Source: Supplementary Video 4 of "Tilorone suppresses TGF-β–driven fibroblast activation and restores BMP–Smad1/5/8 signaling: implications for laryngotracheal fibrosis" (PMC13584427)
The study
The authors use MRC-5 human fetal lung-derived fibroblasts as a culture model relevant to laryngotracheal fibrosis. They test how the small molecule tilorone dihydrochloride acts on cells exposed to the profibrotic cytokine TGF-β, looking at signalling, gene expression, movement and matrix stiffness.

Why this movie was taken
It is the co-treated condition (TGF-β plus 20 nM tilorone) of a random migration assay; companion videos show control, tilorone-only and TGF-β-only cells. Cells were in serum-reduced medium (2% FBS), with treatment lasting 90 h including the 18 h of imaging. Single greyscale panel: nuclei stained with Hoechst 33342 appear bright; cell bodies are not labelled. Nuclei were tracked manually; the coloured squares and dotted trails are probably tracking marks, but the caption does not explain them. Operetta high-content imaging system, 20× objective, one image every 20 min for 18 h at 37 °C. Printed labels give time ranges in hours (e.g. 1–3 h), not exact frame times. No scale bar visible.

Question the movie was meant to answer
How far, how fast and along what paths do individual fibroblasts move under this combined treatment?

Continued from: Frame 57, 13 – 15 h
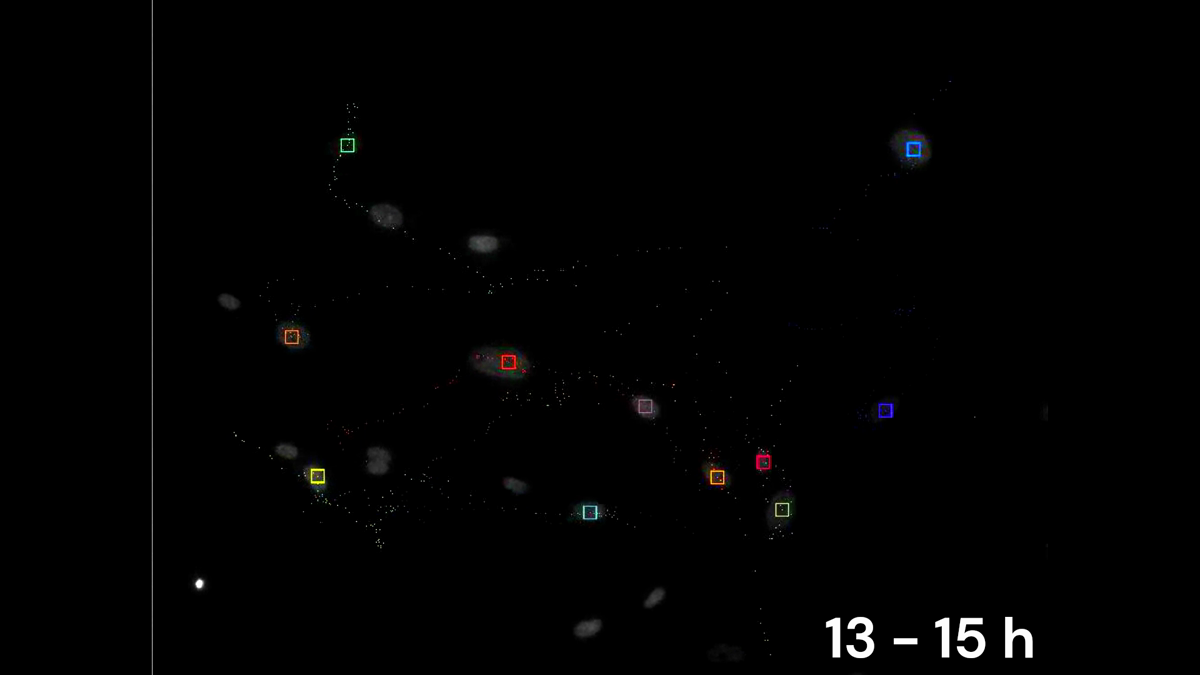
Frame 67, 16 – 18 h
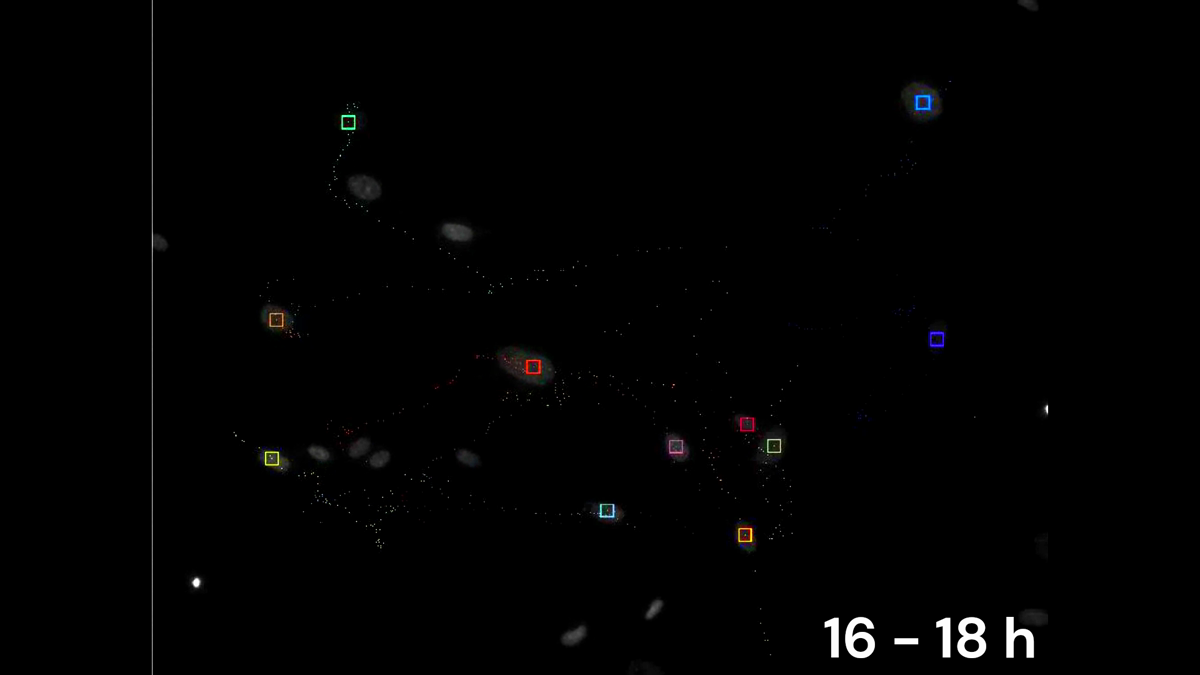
Three fibroblasts between the centre and the sparse side meet and then scatter, the clearest sequence for contact inhibition so far. The smallest nucleus slides down beside the large oval one, and that oval nucleus closes on the third until the two abut. Late in the interval the third runs off one way while the other two retreat the opposite way. Touching fronts probably collapsed and the cells repolarised, though their edges remain unseen.

On the loose group's flank, two neighbours draw side by side, linger, then part quickly on swapped sides, so contact can also end in sliding past. The nearby overlapping pair opens into two distinct nuclei. A small upper cell keeps running outward and reaches the field edge, while the large notched nucleus creeps inward without splitting.

The compact, intensely bright nucleus still barely moves and has shown no chromosome separation for hours, far longer than normal mitosis usually lasts. That favours pyknosis, although mitotic arrest remains possible.

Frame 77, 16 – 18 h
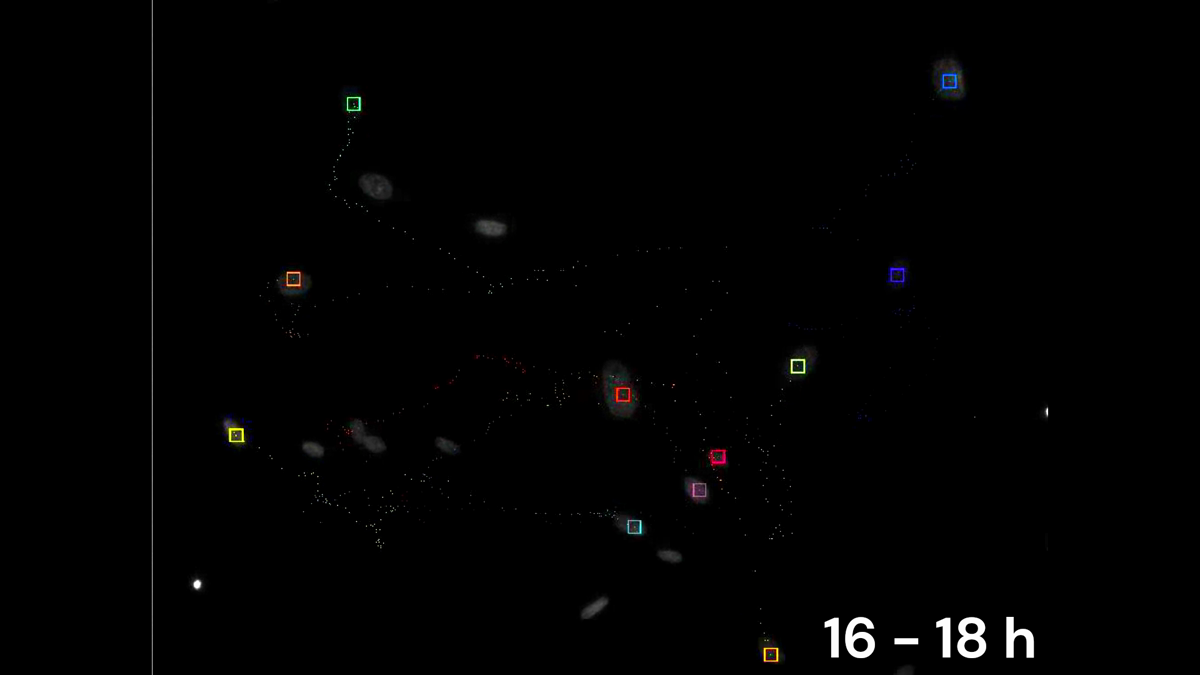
The three fibroblasts that met between the centre and the sparse side go on scattering. The third makes a fast early run of several nuclear lengths and then slows, while the large oval one travels steadily the opposite way. This persistence fits rebuilt front–rear polarity after contact. The smallest leaves the oval cell's side, closes on a nearly stationary neighbour, then turns sharply; both then travel the same way, the neighbour speeding up. Touch may have triggered that shared run, but chance remains possible.

The loose group's large nucleus, previously creeping, speeds up and covers more than its own length toward the open centre while swinging its long axis across its path. It turns as one smooth oval, favouring a single nucleus over two overlapping ones. Probably its cell's actin forces reoriented as it sped up.

Two small cells in the loose group abut again, so their contacts remain reversible. The intensely bright nucleus stays compact and still, further favouring pyknosis.

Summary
These fibroblasts migrate as individuals. Each probably protrudes an actin-rich front, grips the substrate and retracts its rear, carrying along its Hoechst-stained nucleus. Treatment began well before imaging, so the movie samples an established response. At 1–3 h, cells gathered around the largest nucleus on the sparse side while others crowded a loose group. From 4–6 h both gatherings opened, and at 7–9 h neighbouring cells ran in opposite directions. From 10–12 h meetings ended in reversal, sliding past or brief shared travel, and by 16–18 h the population was scattered, with several cells out of view. Nuclei rotated, elongated and changed brightness, sometimes beside neighbours, probably through squeezing, tilting or cell spreading. Overlapping nuclei generally separated again. No division was visible. During 10–12 h one isolated nucleus collapsed to a sphere about a quarter of its former area, and a second compact, bright body appeared at the sparse-side edge; both stayed immobile to the end, which favours pyknosis. Ordinary nuclei dimmed whenever such bright objects were in view, probably from display scaling.

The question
Largely answered in relative units. The 54 distinct images, nine per printed label, fit the stated 20-min interval. Cells followed separate, curved, intermittent paths with no common direction. Nine marked cells followed throughout averaged about one typical nuclear length of displacement per hour; all detectable nuclei had a median near 0.7. From first to last image, the eleven marked cells ended 3 to 16 typical nuclear lengths from their start, most 7 to 12. One crossed the centre in a nearly directed run by 10–12 h, then slowed. One on the sparse side wandered back and forth, ending only three lengths away. A cell of the loose group travelled mostly after 10–12 h. Without a scale bar, absolute speed is unknown, and the first step includes a shared stage shift. Measured the same way, the single companion fields gave about 0.6 (control), 0.4 (tilorone) and 0.6 (TGF-β) lengths per hour; with one field each and unequal density, these cannot establish a treatment effect.

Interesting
First, encounters had different outcomes: reversal at 13–15 h and scattering at 16–18 h, but sliding past or travelling together elsewhere. Contact inhibition may depend on polarity or adhesion strength. I am moderately confident of the variety, less so of actual contact. Imaging membrane and actin, with N-cadherin or Eph receptor perturbation, would test it.

Second, the loose group's large-nucleus cell moved in bouts: nearly still for about 4 h after the initial shared shift, then almost three of its own nuclear lengths in 6 h, about one in the next 5 h and nearly two in the last 2 h. Large nuclei could mark polyploid, senescent or strongly spread myofibroblast-like cells with slow adhesion turnover. The bouts are clear; the cell state is a guess. DNA content, senescence markers, α-SMA and paxillin imaging, matched to tracks, would test it.

Third, one nucleus collapsed unevenly and stayed compact for about 8 h, far beyond the roughly one-hour mitosis of HeLa cells (PMC3180452), while no cell visibly divided. Death is likelier than mitotic arrest. The control movie also shows two nuclei becoming small, bright and compact late on, so this need not be a treatment effect, and Hoechst phototoxicity is possible. Low division could reflect low serum, TGF-β or the dye, which can inhibit proliferation (PMC11468280). Caspase reporters, phospho-histone H3, EdU and unilluminated controls across all conditions would separate these.

